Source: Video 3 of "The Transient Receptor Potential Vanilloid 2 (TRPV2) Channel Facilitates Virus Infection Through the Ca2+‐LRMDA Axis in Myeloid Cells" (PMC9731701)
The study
The authors work with mouse myeloid cells that lack the calcium-permeable channel TRPV2 (Lyz2-Cre; Trpv2 fl/fl), put normal or mutant channels back, and test what this does to infection by several viruses.

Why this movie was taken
It is one of a set of live recordings of single bone marrow-derived dendritic cells exposed to SV40 virus particles. The cell here should be a TRPV2-knockout cell given back a TRPV2 channel: probably the wild-type channel, but possibly the E572Q mutant, which still conducts current but does not let calcium in; the file does not say which. Green is CellMask Green, a plasma membrane stain. Red is the channel for near-infrared quantum dots packed inside the SV40 particles. In the paper's matching still images, arrows mark SV40 particles. Imaging was by structured illumination microscopy at 37 °C. The printed clock runs from 0 to 15 min over 16 frames, so about 1 min apart. The scale bar is unlabelled; it is 5 µm in the paper's similar images.

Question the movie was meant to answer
Where is the marked virus particle relative to the cell membrane, and does its position change over time?

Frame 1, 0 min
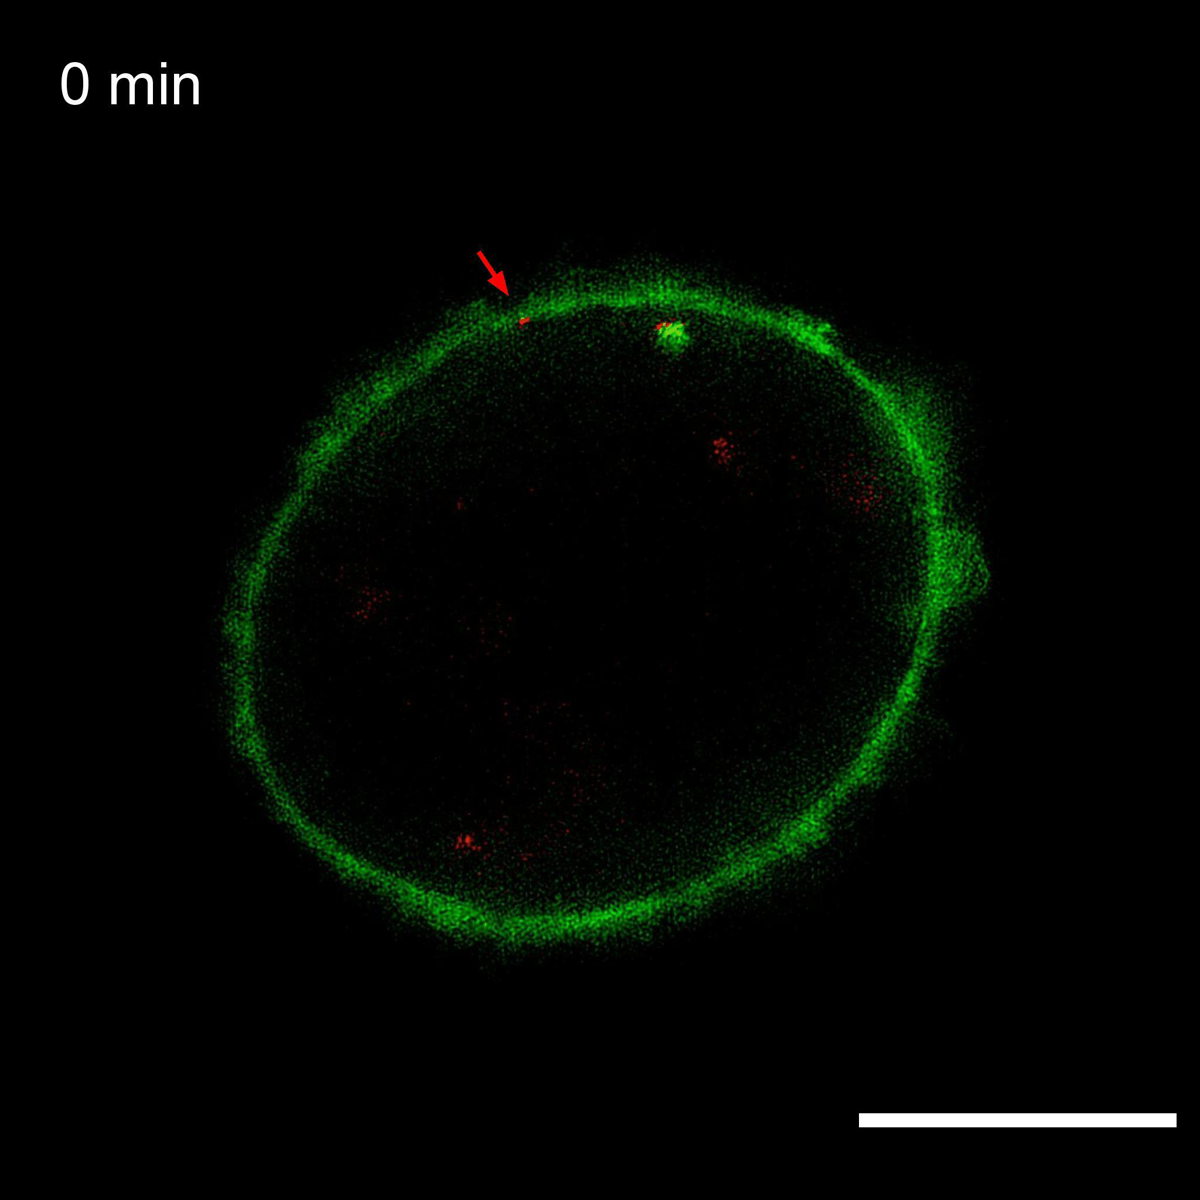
A dendritic cell samples its surroundings by continually ruffling and internalising its plasma membrane, and SV40 can exploit that uptake. SV40 is a non-enveloped virus about 45-50 nm across. In other cells its VP1 coat binds the ganglioside GM1, curves the membrane inward and enters by endocytosis, travelling through endosomes to the ER. TRPV2 admits calcium, which could alter the cortical actin and membrane mechanics that govern this inward step. The experiment asks whether a particle on a knockout cell given back a TRPV2 channel stays at the surface or moves inside.

At time zero the cell is rounded, roughly 11 µm across, with a continuous CellMask-stained membrane and a few bulges that are probably ruffles or small blebs. The arrowed quantum-dot signal lies on the inner edge of the membrane band, so the particle is at the surface or just beginning to enter; the band is too thick relative to a virion to tell which. Nearby, another quantum-dot signal caps a CellMask-positive body about 0.5 µm wide just beneath the membrane, probably an endocytic vesicle or an infolding cut in cross-section. The fainter, speckled signals deeper in the cell may be virus taken up earlier, particles out of focus or background.

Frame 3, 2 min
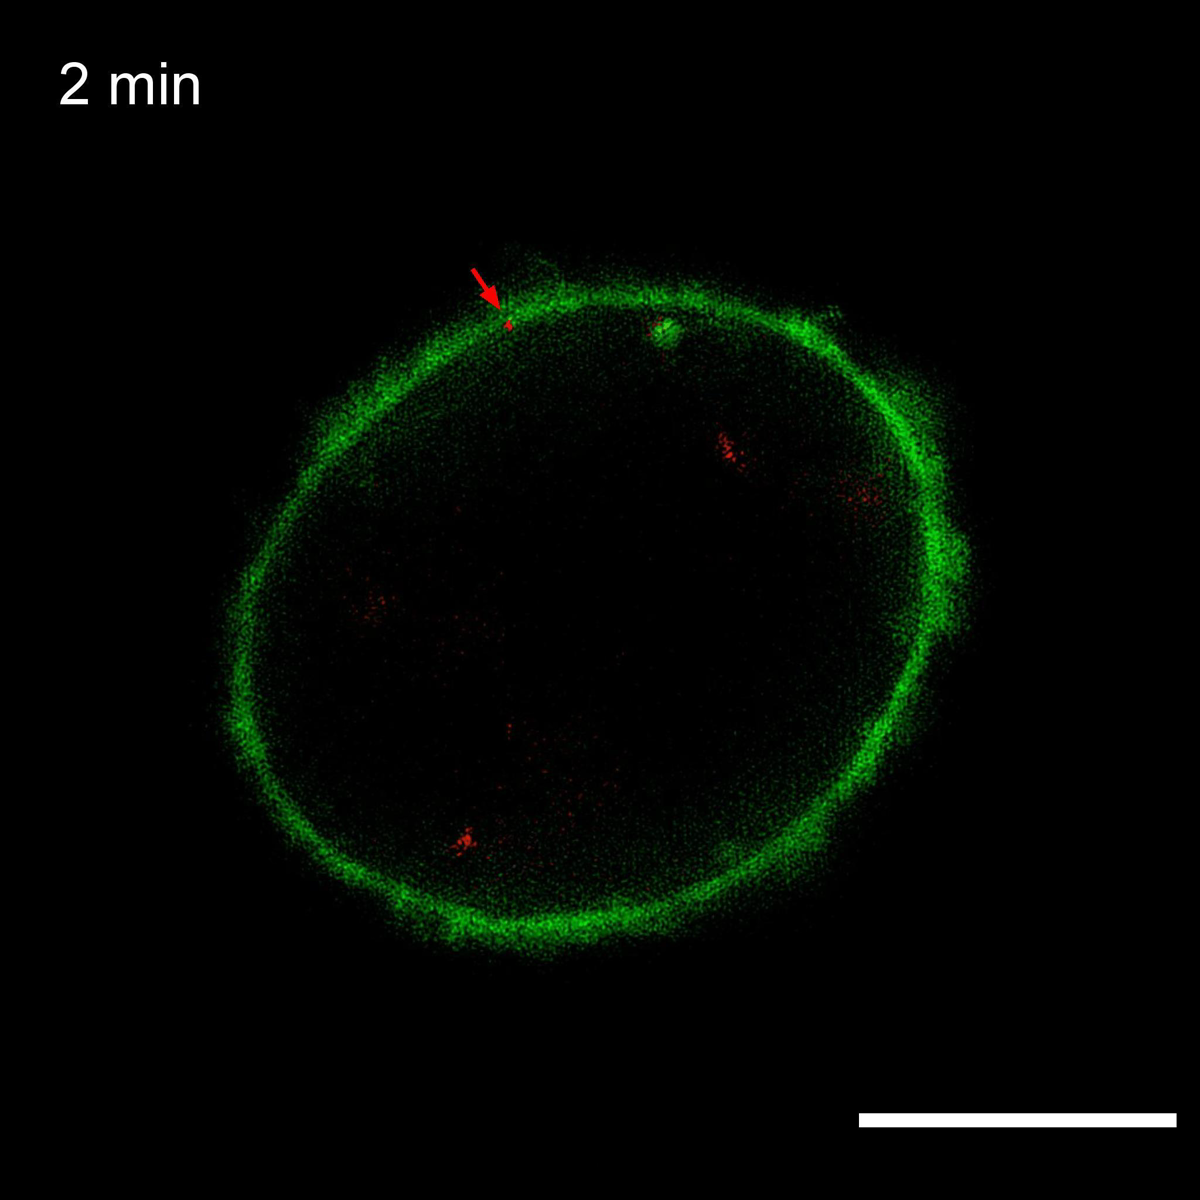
The virus has not clearly entered yet. The arrowed SV40 particle still lies at the inner edge of the CellMask-stained band, having shifted about 0.2 µm, mostly along the membrane and partly with a slight drift of the whole cell. Such confined movement fits a virion held by its receptors, perhaps GM1, or sitting in a shallow pit; a vesicle still pressed against the cortex would look the same.

The cell surface changes more. The rounded bulge on the flank far from the particle sinks into a low, broad swelling. In other cells, actomyosin reassembles under a bleb and pulls it back within a minute or two, so this is probably retraction, though a ruffle folding out of the optical section remains possible.

The CellMask-positive body stays just beneath the membrane while its stain and adjoining quantum-dot signal weaken, probably because it is moving out of focus. The deeper signals largely hold their places, which suggests little long-range transport over these two minutes.

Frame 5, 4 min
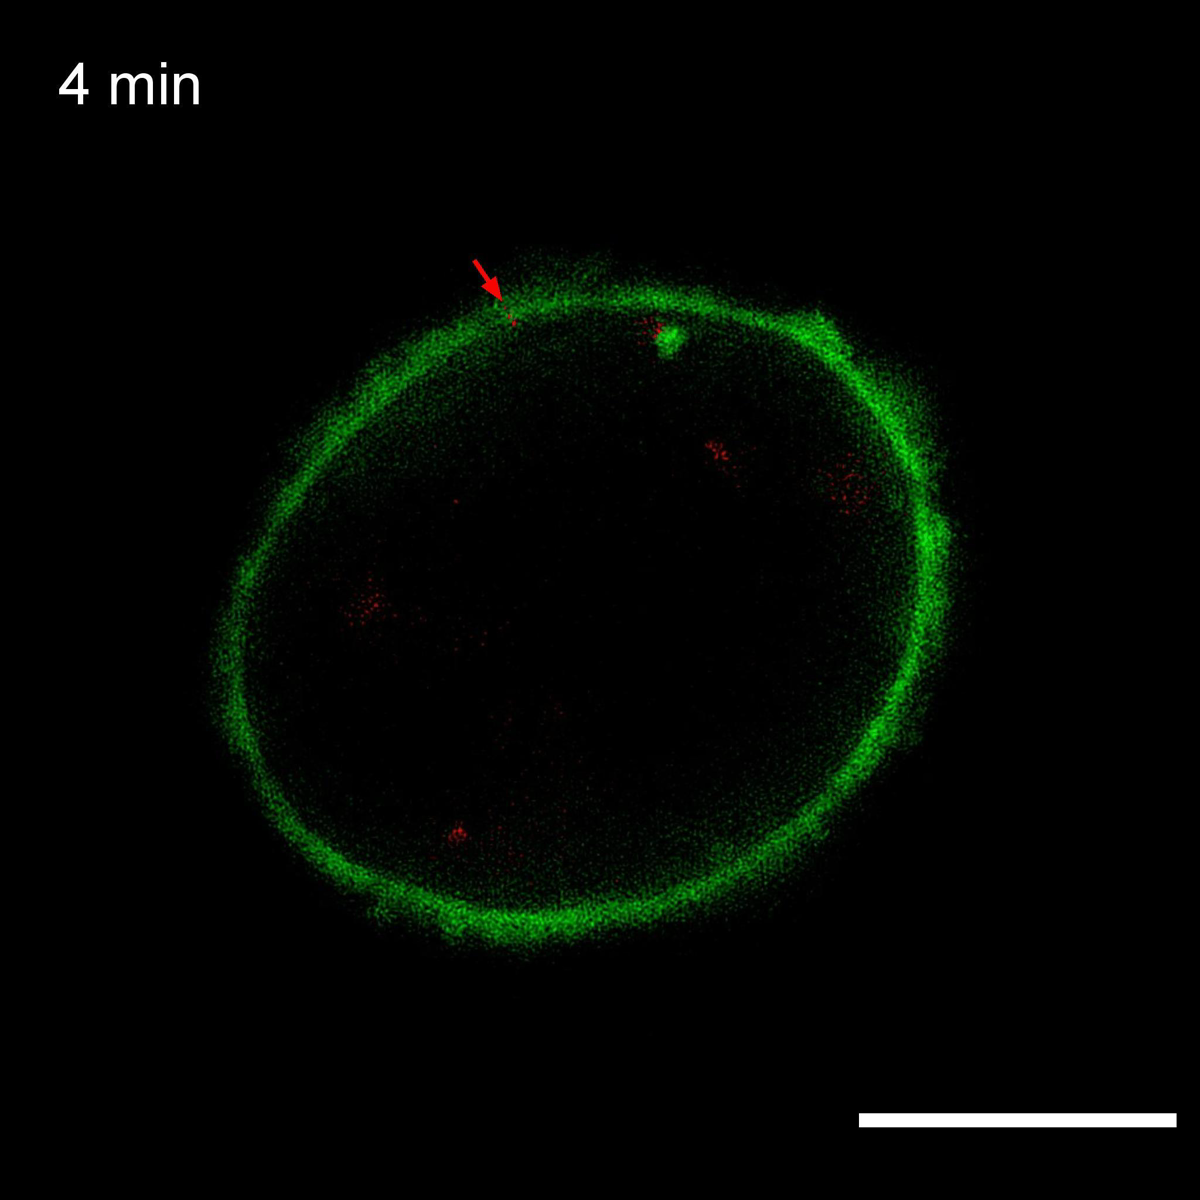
The virus is still held at the cell edge and rocks across the membrane band rather than travelling. The arrowed SV40 signal moves outward by about 0.1 µm into the middle of the CellMask band at 3 min. By 4 min it has drawn out into three weaker speckles spanning the band, with the strongest back at the inner border where the signal lay at 2 min. A particle being carried inward should move away from the membrane, so this favours a virion confined at the surface or in a shallow pit. Such small steps could also be cortical movement or focus, and the weaker signal does not mean the virus has come apart.

The cortex keeps remodelling: the low swelling on the far flank flattens further, mostly in the last minute, while a small bulge on the shoulder nearer the virus broadens. Local actomyosin contraction and renewed ruffling probably drive this.

The CellMask-positive body brightens again, so its earlier dimming was probably focus rather than departure. Quantum-dot signal still sits against its membrane-facing side, so virus may be attached to it, but nothing shows virus inside. Most deeper signals shift slightly with the cell, without clear directed transport.

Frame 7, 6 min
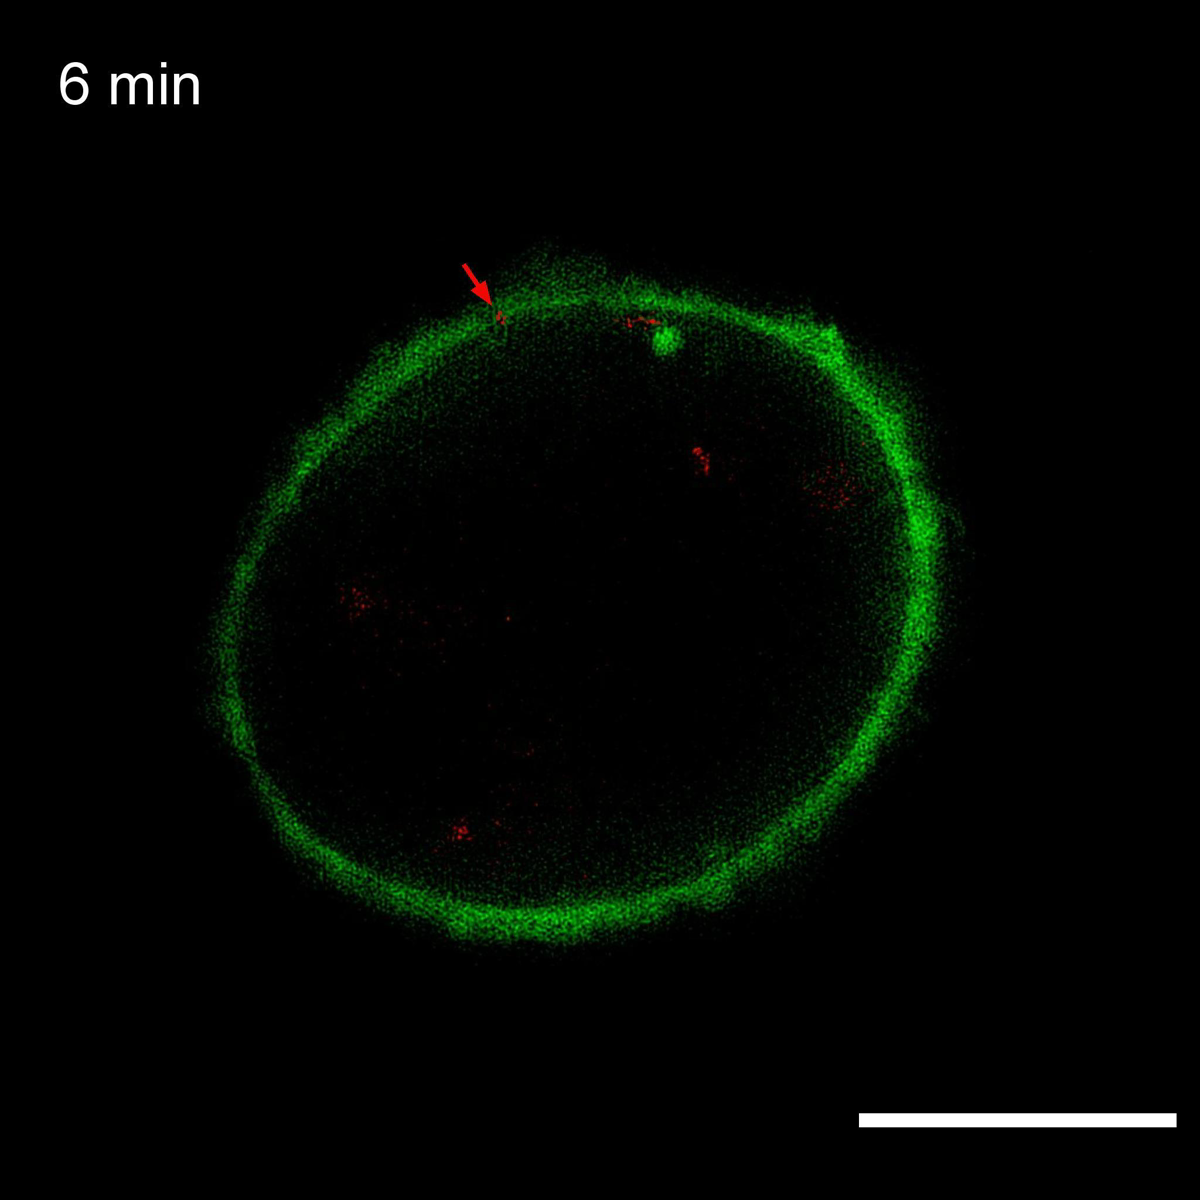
The virus still has not moved clearly inside. The arrowed SV40 signal tightens into a compact spot at the inner part of the CellMask band and shifts only about 0.2 µm. Several deeper signals and the cell outline shift the same way, so much of this is probably cell drift rather than transport. Faint CellMask now extends inward around and below the particle, which could be a shallow membrane pit. It is close to the noise, with only a hint at 5 min, and becomes distinct at 6 min.

The second quantum-dot signal parts slightly from the CellMask-positive body. It draws out into a streak about 0.5 µm long in the gap between the body and the surface membrane, while the body stays put. This weakens the idea that virus is fixed to it; a particle moving beneath the cortex during image acquisition, or two neighbouring particles, would fit.

The cortex keeps ruffling: the shoulder bulge sharpens to a peak, the membrane fringe beside the arrowed particle rises, and a thin protrusion appears on the nearby flank, probably through local actin assembly.

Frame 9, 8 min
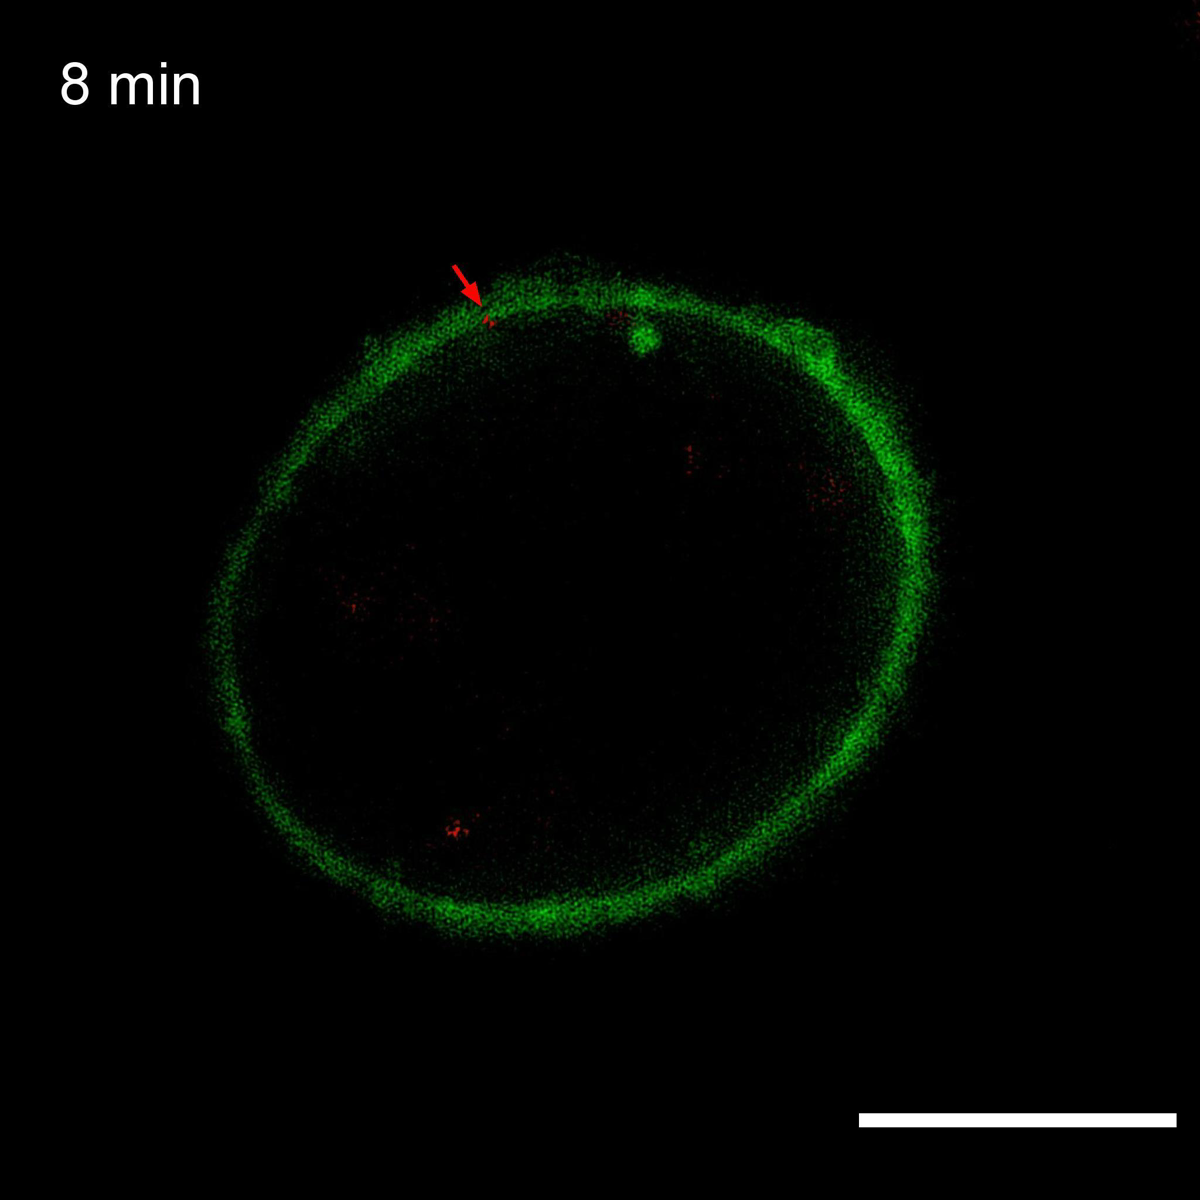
The cell's outer layer appears to slide a short way, carrying surface structures with it, and the virus goes little or no deeper. In the last minute the arrowed SV40 signal, the second quantum-dot signal and the CellMask-positive body all move about 0.3-0.4 µm the same way along the membrane. The cell outline and most deeper signals shift only about 0.1-0.2 µm or less, so whole-cell drift alone does not explain it. Actomyosin-driven cortical flow or a slight roll of the cell would fit.

The arrowed signal had first moved about 0.2 µm the other way, so its net shift is only about 0.2 µm, and it ends at the inner edge of the CellMask band. That favours tethering at or just beneath the surface. The faint inward CellMask patch is still there: at 7 min the particle lies to one side of it, and at 8 min the particle is again just above it. A lasting membrane fold at this spot is therefore plausible, though the particle's brief shift away shows that the two are not rigidly joined.

Ruffling continues: the shoulder peak blunts and the thin flank protrusion disappears, probably by retraction or leaving focus. The elongated deeper signal fades without a clear path, so focus is as likely as transport.

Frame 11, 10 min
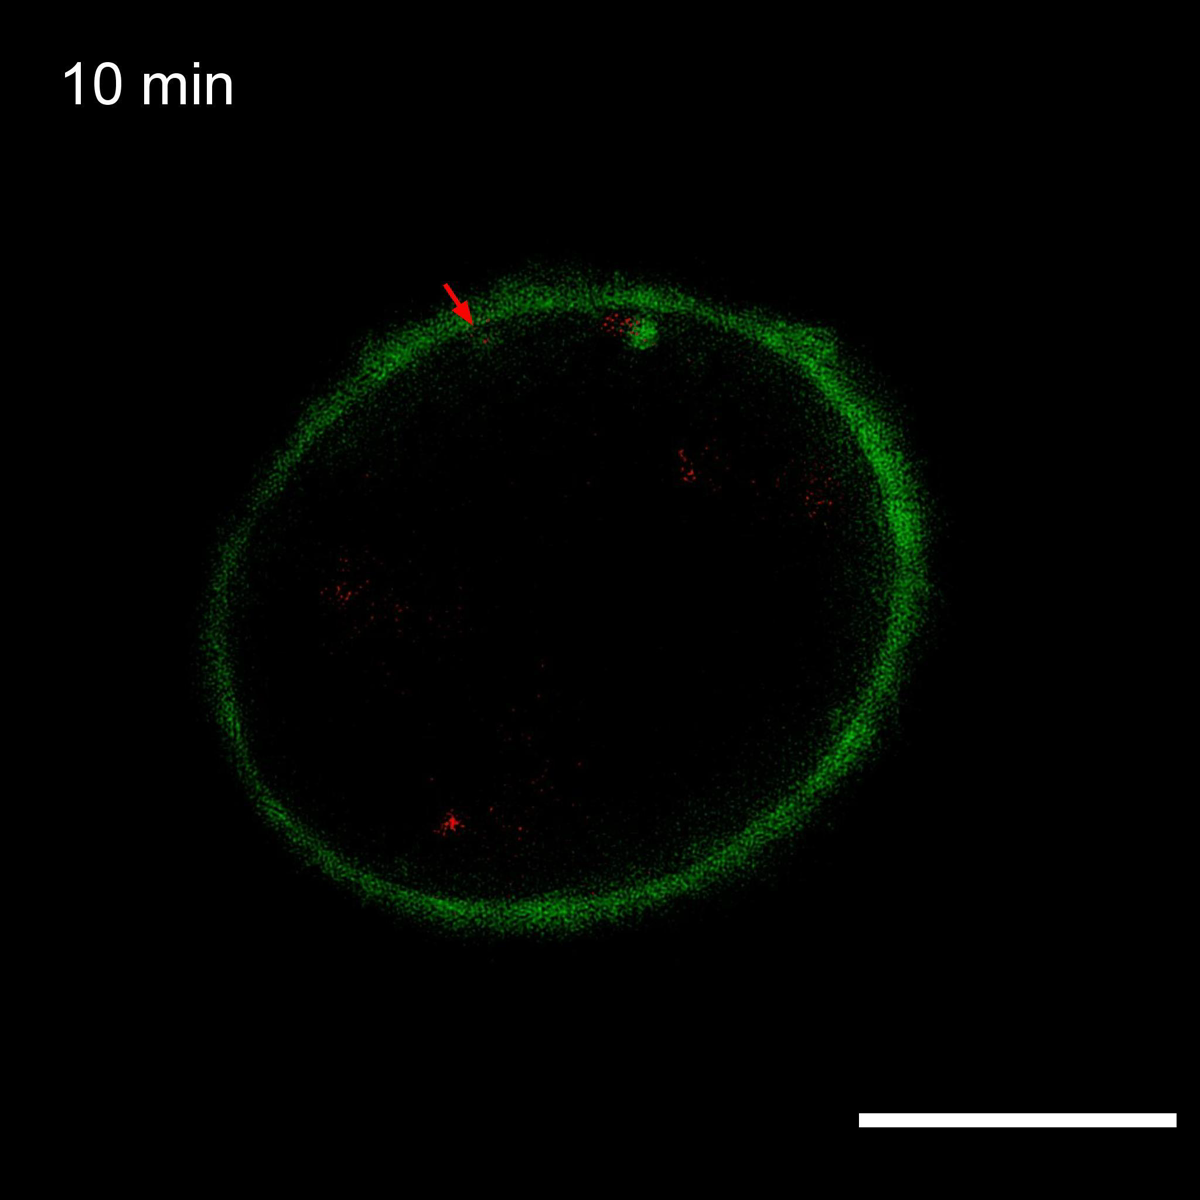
The SV40 particle may have taken its first small step inward, but one frame cannot establish entry. The arrowed signal holds still until 9 min, then weakens and its main speckle lies about 0.25-0.3 µm deeper, just inside the CellMask band, while a fainter speckle remains at the band. The neighbouring body and deeper signals shift about 0.2 µm or less, so whole-cell drift does not fully explain this. The step takes the main speckle into the faint CellMask patch that has lain beneath the particle since about 6 min and now stands out more sharply from the cytoplasm around it. That is expected if virus were moving into an existing membrane fold or pinching off with it. A focus change could mimic both dimming and displacement.

The second quantum-dot signal strengthens and broadens until it touches the CellMask-positive body, with speckles overlapping its edge. This renewed contact makes their separation at 6 min look temporary, and would fit virus loosely associated with an endocytic compartment or simply crowded against it; uptake into the body is not shown. The deeper signals still show no directed transport, and the surface ruffles change only modestly.

